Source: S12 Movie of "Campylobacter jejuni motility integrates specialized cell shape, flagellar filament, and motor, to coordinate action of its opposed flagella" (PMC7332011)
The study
The authors label the flagella of C. jejuni, a helical bacterium with one flagellum at each pole, and use video microscopy to test how flagella, filament composition and cell shape contribute to swimming.

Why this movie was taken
It is a population-level competition assay between two strains in one chamber. Both carry FlaA S397C, so filaments bind maleimide dyes. Top panel: Δpgp1 (straight cells, lacking a peptidoglycan peptidase), DyLight 488. Bottom panel: WT (helical cells), DyLight 594. Both panels show the same field, split by colour with a dual-view system and displayed in grey. Equal volumes of the strains at equal density (O.D. 1.0) were mixed in Mueller-Hinton broth with 0.5% methylcellulose (viscous). The 10× objective was focused where the chamber meets its double-sided tape, the oxygen-rich border; no label marks it, but it is probably the boundary at left. Recording began immediately after injection: 1 frame/s, 120 s, area 1100 × 850 µm, no printed clock or scale bar.

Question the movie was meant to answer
How is each strain distributed relative to the taped border over time, and do the two strains differ?

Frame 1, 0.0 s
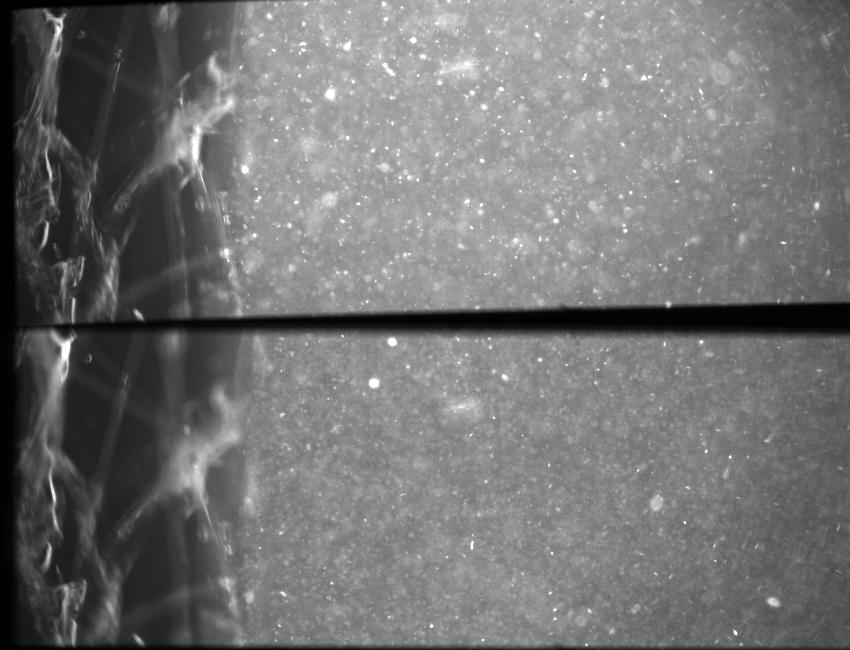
The chamber holds two *Campylobacter jejuni* strains sharing one viscous medium, each cell normally driven by a rotary-motor flagellum at each pole. Maleimide dye on the FlaA cysteines marks the filaments, so the signal reports flagellated cells, and probably shed filaments too, rather than cell bodies. Wild-type cells are helical. Cells of Δpgp1 are straight because, without the Pgp1 peptidase, their peptidoglycan is not trimmed in the way that helical shape requires.

*C. jejuni* is a microaerophile that respires oxygen and steers by energy taxis. In a dense suspension, respiration can draw oxygen down, so cells able to swim may gather where it is replenished, here presumably along the tape. Because both strains meet the same medium and border, the assay asks whether losing helical shape limits that migration in methylcellulose.

At injection, both strains are spread through the fluid right up to the border, and neither has formed a dense band there, as expected of a freshly mixed suspension. Δpgp1 shows more bright points and wild type a finer, hazier texture, but different dyes and focus prevent reading this as cell number. The largest round spots are probably aggregates or debris. A single frame cannot show who is swimming.

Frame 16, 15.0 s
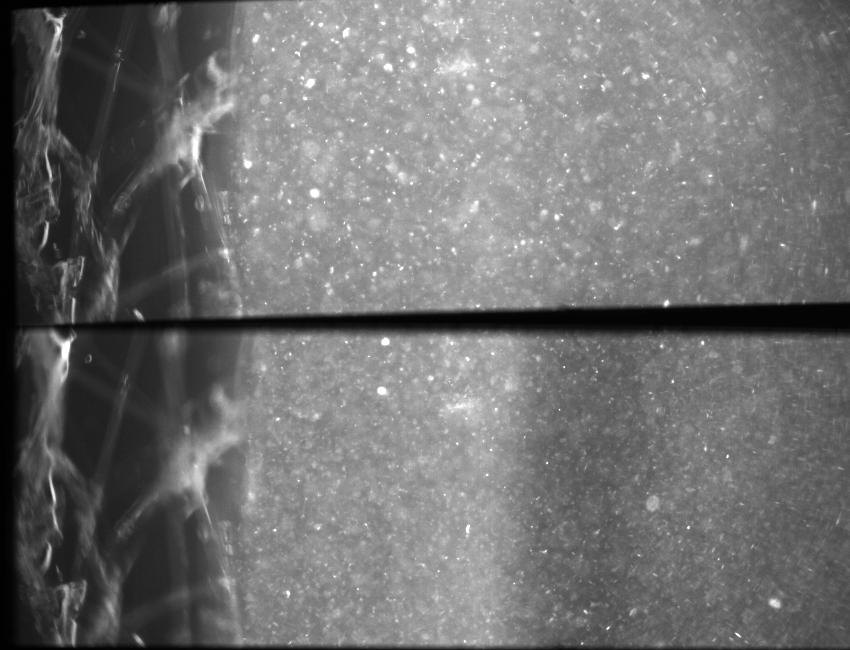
Wild-type cells have begun to migrate collectively. Within the first 5 s they start clearing from a strip in the interior and crowd into a band on its border-facing side, roughly 350-400 µm from the presumed tape edge. By 15 s the band's rear edge is sharp, having advanced toward the border at about 5-6 µm/s, and the strip has lost roughly 40% of its starting signal. Large particles near the front drift under 1 µm/s with no shared direction toward the border, so flow is unlikely to carry the band; active, directed swimming fits better.

Respiration has probably depleted oxygen in the interior, and energy taxis holds cells at the retreating edge of the oxygenated zone. This refines my earlier expectation: they gather first at an internal front, not at the tape. Cells deeper than the cleared strip remain dispersed, perhaps because they have too little oxygen to power swimming.

Δpgp1 shares this medium and responds much more weakly: it dims by little more than a tenth in the same strip and forms a faint crest at the wild-type band's rear edge. Straight cells may migrate less efficiently here, but could simply be slower to respond.

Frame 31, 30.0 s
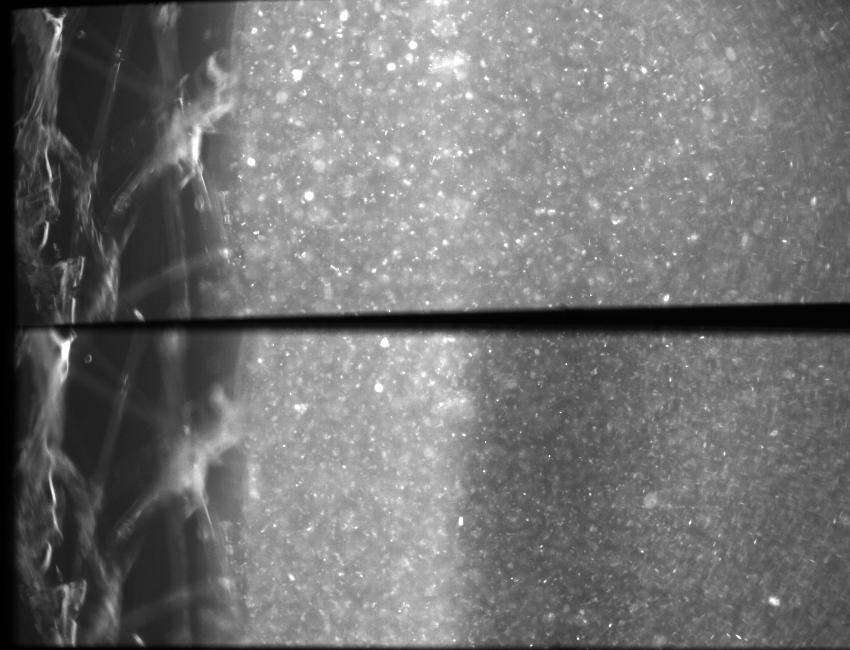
Wild-type cells keep retreating, probably with the edge of the oxygenated zone, and are concentrated as that zone narrows. The band's rear edge advances about 65-70 µm in 15 s, near 4.5 µm/s, leaving it roughly 290 µm from the presumed tape edge. Wild-type signal rises across the whole zone ahead of this edge while the strip behind widens, and the total changes little, so cells are being swept up rather than lost.

Some particles creep toward the border, but most move under 1 µm/s and the edge overtakes them, so flow cannot explain its advance. Individual C. jejuni average over 30 µm/s in methylcellulose of moderate viscosity (PMC10790790), so the pace is probably set by the retreating oxygen contour, not by swimming speed. The population beyond the cleared strip still has not joined, consistent with cells stranded without enough oxygen.

Δpgp1 now forms its own weak band, about a tenth above its starting signal, with a rear edge some 40 µm behind the wild-type one. Next to the border, wild type has brightened by about a quarter but Δpgp1 not at all, so dye leakage cannot account for this band. Some straight cells are following, while most are left behind.

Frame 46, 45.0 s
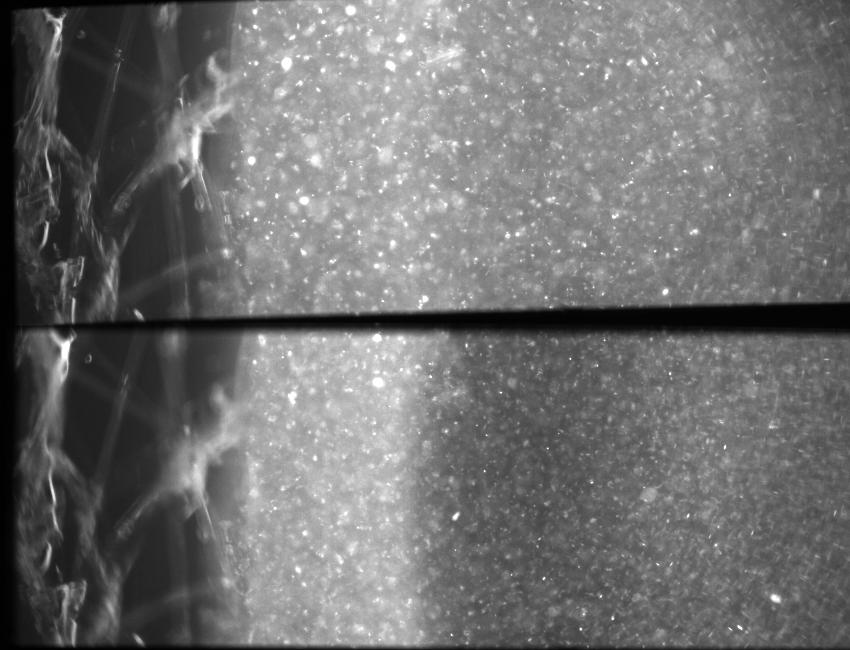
Wild-type cells are still being swept toward the border as their habitable zone shrinks. The rear edge moves about 60 µm in 15 s, near 4 µm/s and slightly slower than before, leaving a crowded zone roughly 230 µm wide. One large particle that sat at the edge barely moved and now lies behind it, in cleared medium, so the retreat is the cells' own movement relative to the fluid. Oxygen consumption by the crowded cells probably keeps pushing the contour toward the tape, while supply from the border would increasingly oppose it.

The cleared strip's far boundary hardly shifts, so deeper wild-type cells remain stranded. A small hazy patch that also stays behind the front appears in both strains' channels, and may be cells or shed filaments caught on debris.

Δpgp1 cells keep migrating as a weak band that trails the wild-type rear edge by about 35 µm. The strip they leave has lost about a fifth of its signal, against about half for wild type, so fewer straight cells follow the same cue. Next to the border Δpgp1 has not risen at all although wild type has risen by 40%, which again argues against leakage between channels.

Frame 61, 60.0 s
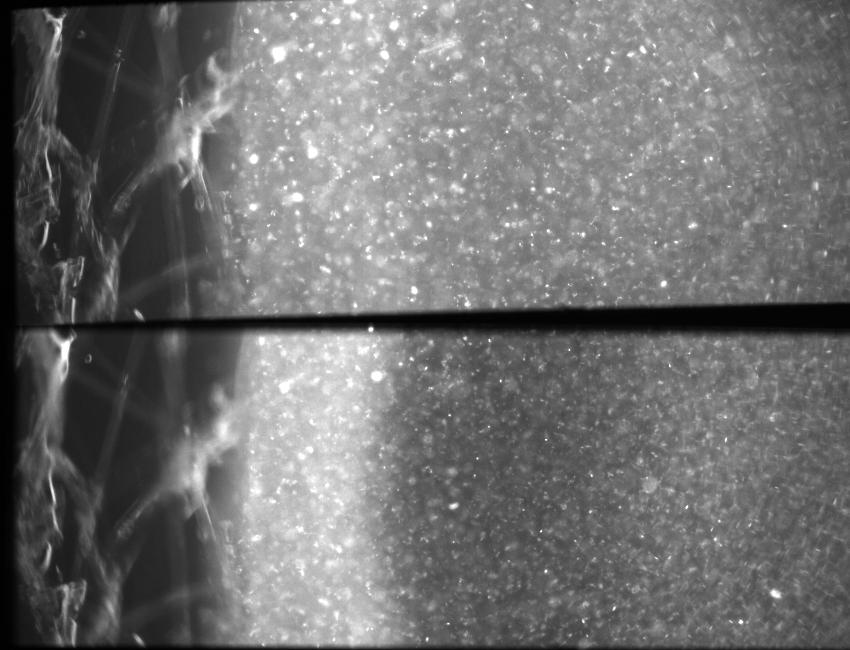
Wild-type cells are still retreating toward the border, but more slowly, which suggests oxygen supply is starting to catch up with consumption. The rear edge advances only about 45-50 µm in 15 s, a little over 3 µm/s, compared with about 65-70 and then 60 µm over the previous two intervals. As the oxygenated layer thins, the gradient from the border should steepen and diffusion should deliver oxygen faster, so the contour would be expected to settle where that supply matches respiration.

Wild-type cells now occupy a zone roughly 180 µm wide, and their signal has risen across it while the total has changed little, as when the same cells are packed into less space. The edge has just caught up with a large particle that was well inside the zone at 45 s and hardly moved, again ruling out bulk flow. Deep in the interior the dispersed signal stays put, and its fine texture now changes little from second to second apart from a shared slow drift, as expected if those cells have largely stopped swimming.

Δpgp1 carries a broad, weak band about 35 µm behind the wild-type edge. It has moved toward the border throughout the minute, so its cells sense and follow the cue; fewer of them keep up, which points to inefficient migration rather than a late start.

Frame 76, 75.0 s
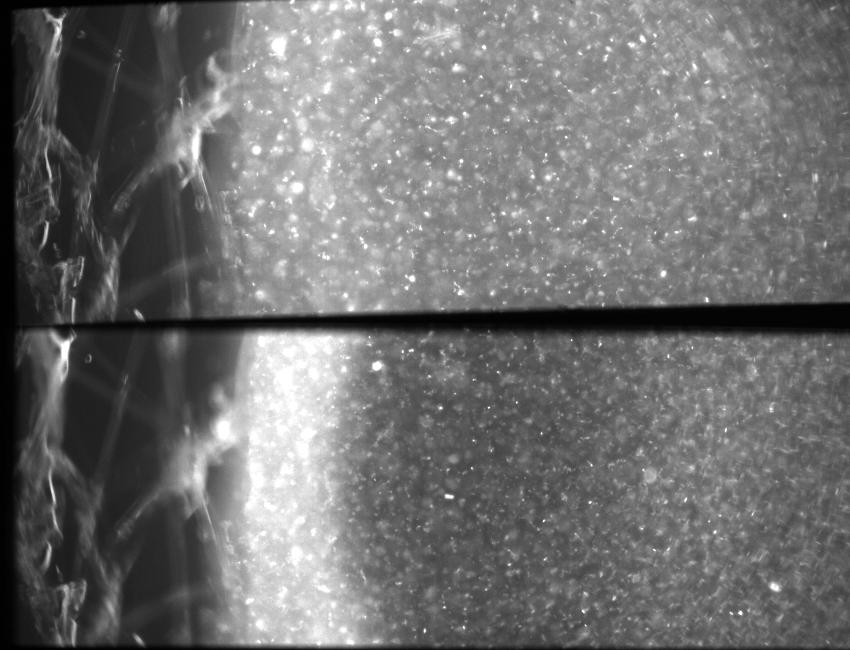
Wild-type cells are being packed against the border as their oxygenated refuge keeps shrinking. The rear edge advances about 50-55 µm in 15 s, leaving a zone roughly 130 µm wide. That is 3-4 µm/s, with no clear further slowing over this interval, so consumption by the crowd probably still exceeds supply.

Wild-type signal climbs steeply across the band, most of all beside the presumed tape edge, so cells now gather toward the probable oxygen source as well as at the retreating front. The total signal over the field has stayed nearly constant, so the climb reflects the same cells crowding into a narrower layer rather than new arrivals from outside. The particle at the edge at 60 s has not moved toward the border and is left behind in cleared medium, while the deeper wild-type population stays dispersed.

Δpgp1 forms a weak, narrowing band about a fifth above its starting signal, its rear edge now some 60 µm behind the wild-type edge. Most straight cells remain spread through the interior, where about three-quarters of their signal is left against less than half for wild type, so the gap between strains has widened.

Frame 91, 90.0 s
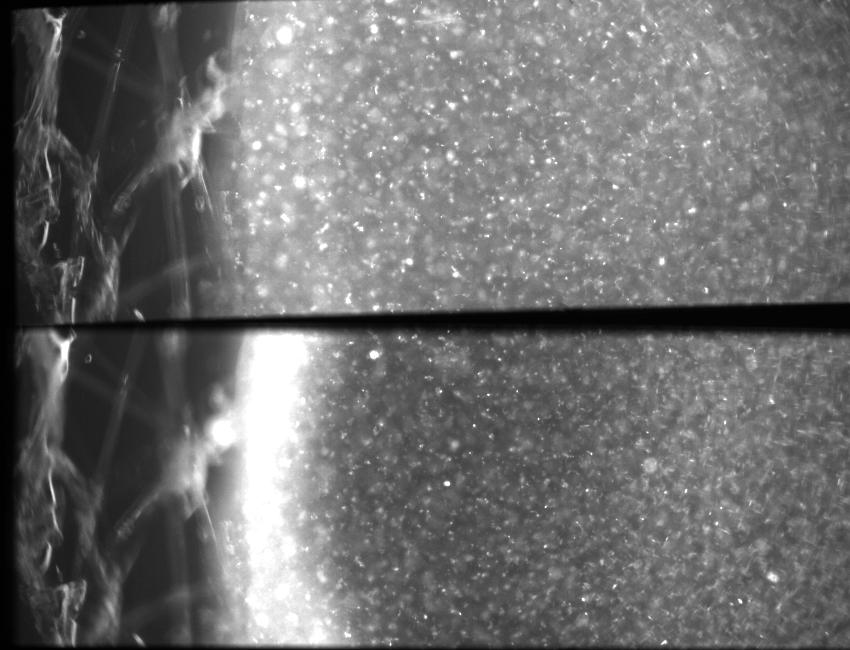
Wild-type cells are now compacted into a dense layer against the presumed tape edge, and respiration in that crowd probably still outpaces oxygen supply. The rear edge advances another 40-45 µm in 15 s, roughly 3 µm/s, leaving a layer some 85-90 µm wide. Signal saturates across much of it, first beside the border, so the densest cells now lie nearest the probable oxygen source rather than along the retreating front. A dimmer fringe behind this core may be cells still catching up or losing power.

Particles in the cleared strip drift at about 1 µm/s along the border and hardly at all toward it, so swimming rather than flow still explains the packing. The strip persists, and deeper wild-type cells remain dispersed.

Δpgp1 cells have also reached the border, but build no comparable layer. Their signal there is only about a fifth to a quarter above its start, while wild type has at least doubled, and their rear edge still lags by about 40 µm. Most straight cells stay spread through the interior, supporting a real deficit in collective migration through this viscous medium.

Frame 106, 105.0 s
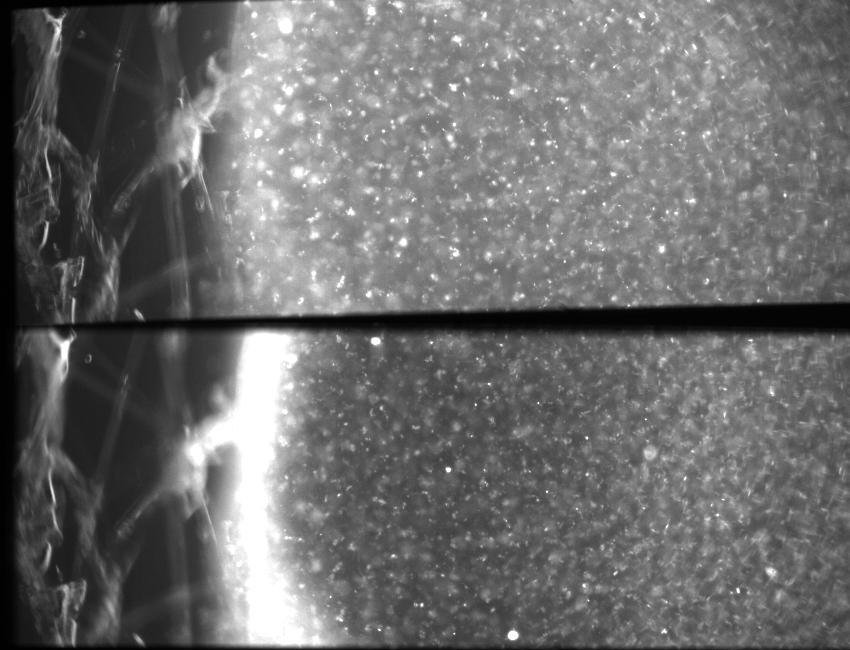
Wild-type cells are still compacting against the presumed tape edge, but the retreat is slowing, as expected if oxygen supply to such a thin layer is approaching what the crowd consumes. The rear edge advances about 30-35 µm in 15 s, roughly 2 µm/s, leaving a saturated layer mostly 45-65 µm wide. Particles in the cleared strip drift along the border at about 1 µm/s, not toward it, so swimming still accounts for the packing.

Wild-type signal also reaches beyond the main edge: between about 95 and 98 s, a round bright pocket beside the border becomes an arm along a tape projection. Δpgp1 signal shifts along the same projection in the same seconds, more strongly than leakage in the open chamber would predict. Two strains that migrate so unequally would hardly swim in together, so liquid probably wetted the gap and carried cells of both into a crevice nearer the air.

Along the open border Δpgp1 builds only a weak layer, about a third above its starting signal and trailing the wild-type edge by some 20 µm. Most straight cells remain dispersed, as do the deeper wild-type cells.

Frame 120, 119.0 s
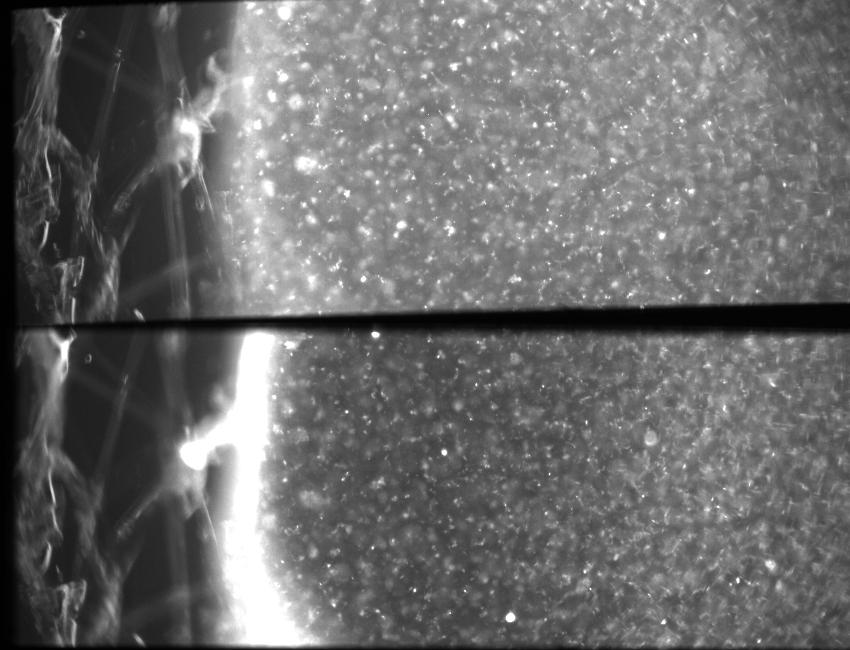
Wild-type cells are settling into a thin layer against the presumed tape edge, as expected if oxygen entering there now nearly matches what the crowd respires. The rear edge advances only about 15-20 µm in 14 s, just over 1 µm/s, leaving a saturated layer mostly 40-50 µm wide. Particles still drift along the border at a little over 1 µm/s but under 0.5 µm/s toward it, so flow could explain only a minor part of this slow advance.

Wild-type signal also fills the far end of the arm, saturating it within a few seconds, and Δpgp1 signal rises there too. Wild-type cells probably keep swimming in, but the shared rise suggests that liquid entry delivered both strains.

Δpgp1 ends as a faint border band, a little over a third above its starting signal, where wild type has more than doubled. Its interior has lost at most about 30% of its signal, against nearly 60% for wild type, so most straight cells stay dispersed. Over two minutes the strains separate clearly, supporting helical shape as an aid to migration in viscous medium. Deeper wild-type cells also never join, so shape alone does not suffice: probably, cells also need oxygen within reach.

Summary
*C. jejuni* swims with rotary flagella and steers by energy taxis toward conditions that support respiration. Oxygen was not measured, but a likely account is that the dense suspension consumed it faster than the border resupplied it.

At 0 s both strains' FlaA signal reached the border without a dense band. Within 5 s wild-type cells began clearing an interior strip and gathering on its border side. Their sharp rear edge retreated past large particles that barely drifted toward the border, so they were swimming. It lay about 290 µm from the presumed tape edge at 30 s, 180 µm at 60 s and 85-90 µm at 90 s. By 119 s a saturated layer 40-50 µm wide remained, and the retreat had slowed from about 5 to 1 µm/s, probably as oxygen supply approached consumption. The densest cells shifted from the internal front to the border after 60 s. Δpgp1 cells followed as a much weaker band, its rear edge some 15-60 µm behind. Most Δpgp1 cells, and wild-type cells beyond the cleared strip, stayed dispersed.

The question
The strains differ. Wild-type cells form a retreating band by 15-30 s and a dense border layer by 90-119 s, at least doubling their signal there and clearing nearly 60% of it from the strip. Δpgp1 cells migrate in the same direction, but end only a little over a third above their starting signal at the border and lose at most about 30% from the interior.

The movie answers the distribution question clearly for this field; the 30, 60, 90 and 119 s frames show it best. It answers the cause only partly. The shared medium supports helical shape as an aid to collective migration in viscous fluid, but single-cell swimming is not resolved. Δpgp1 flagella show no obvious structural defect in earlier work (PMC3310789), and companion movies of the study describe straight cells that fail to unwrap the leading filament when the motor switches, so poor reversal, and hence poor steering, is a plausible cause. Saturation and different dyes prevent cell counts. One chamber without a dye swap cannot show reproducibility.

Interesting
1. Wild-type cells first gather at an internal front, then pack against the border. The front may track a retreating oxygen contour set by the cells' own respiration (fairly confident). In a companion movie ΔcheY cells form no front while wild type does, so chemotaxis signalling is needed. An oxygen-sensing dye, lower cell densities, respiration inhibitors and energy-taxis mutants would test the oxygen part.

2. Wild-type cells beyond the cleared strip never join the band. Apart from shared drift, the texture there becomes nearly frozen within about a minute while the band stays active, so they have probably lost the power to swim (moderately sure; clumping or settling could contribute). Tracking them at higher magnification and then restoring oxygen would test this; prompt recovery would argue against permanent damage.

3. Δpgp1's weak band is probably real (fairly confident). It trails the wild-type edge, and Δpgp1 signal stays flat beside the border while wild type rises there by a quarter to 40%, so leakage between channels cannot produce it, though leakage may add a little once wild type saturates. In a companion dark-field movie, apparently of Δpgp1 alone, a front also forms but stalls well short of the border, so straight cells need no wild-type partner to make one. Swapped dyes and repeated chambers would show how large the deficit is.

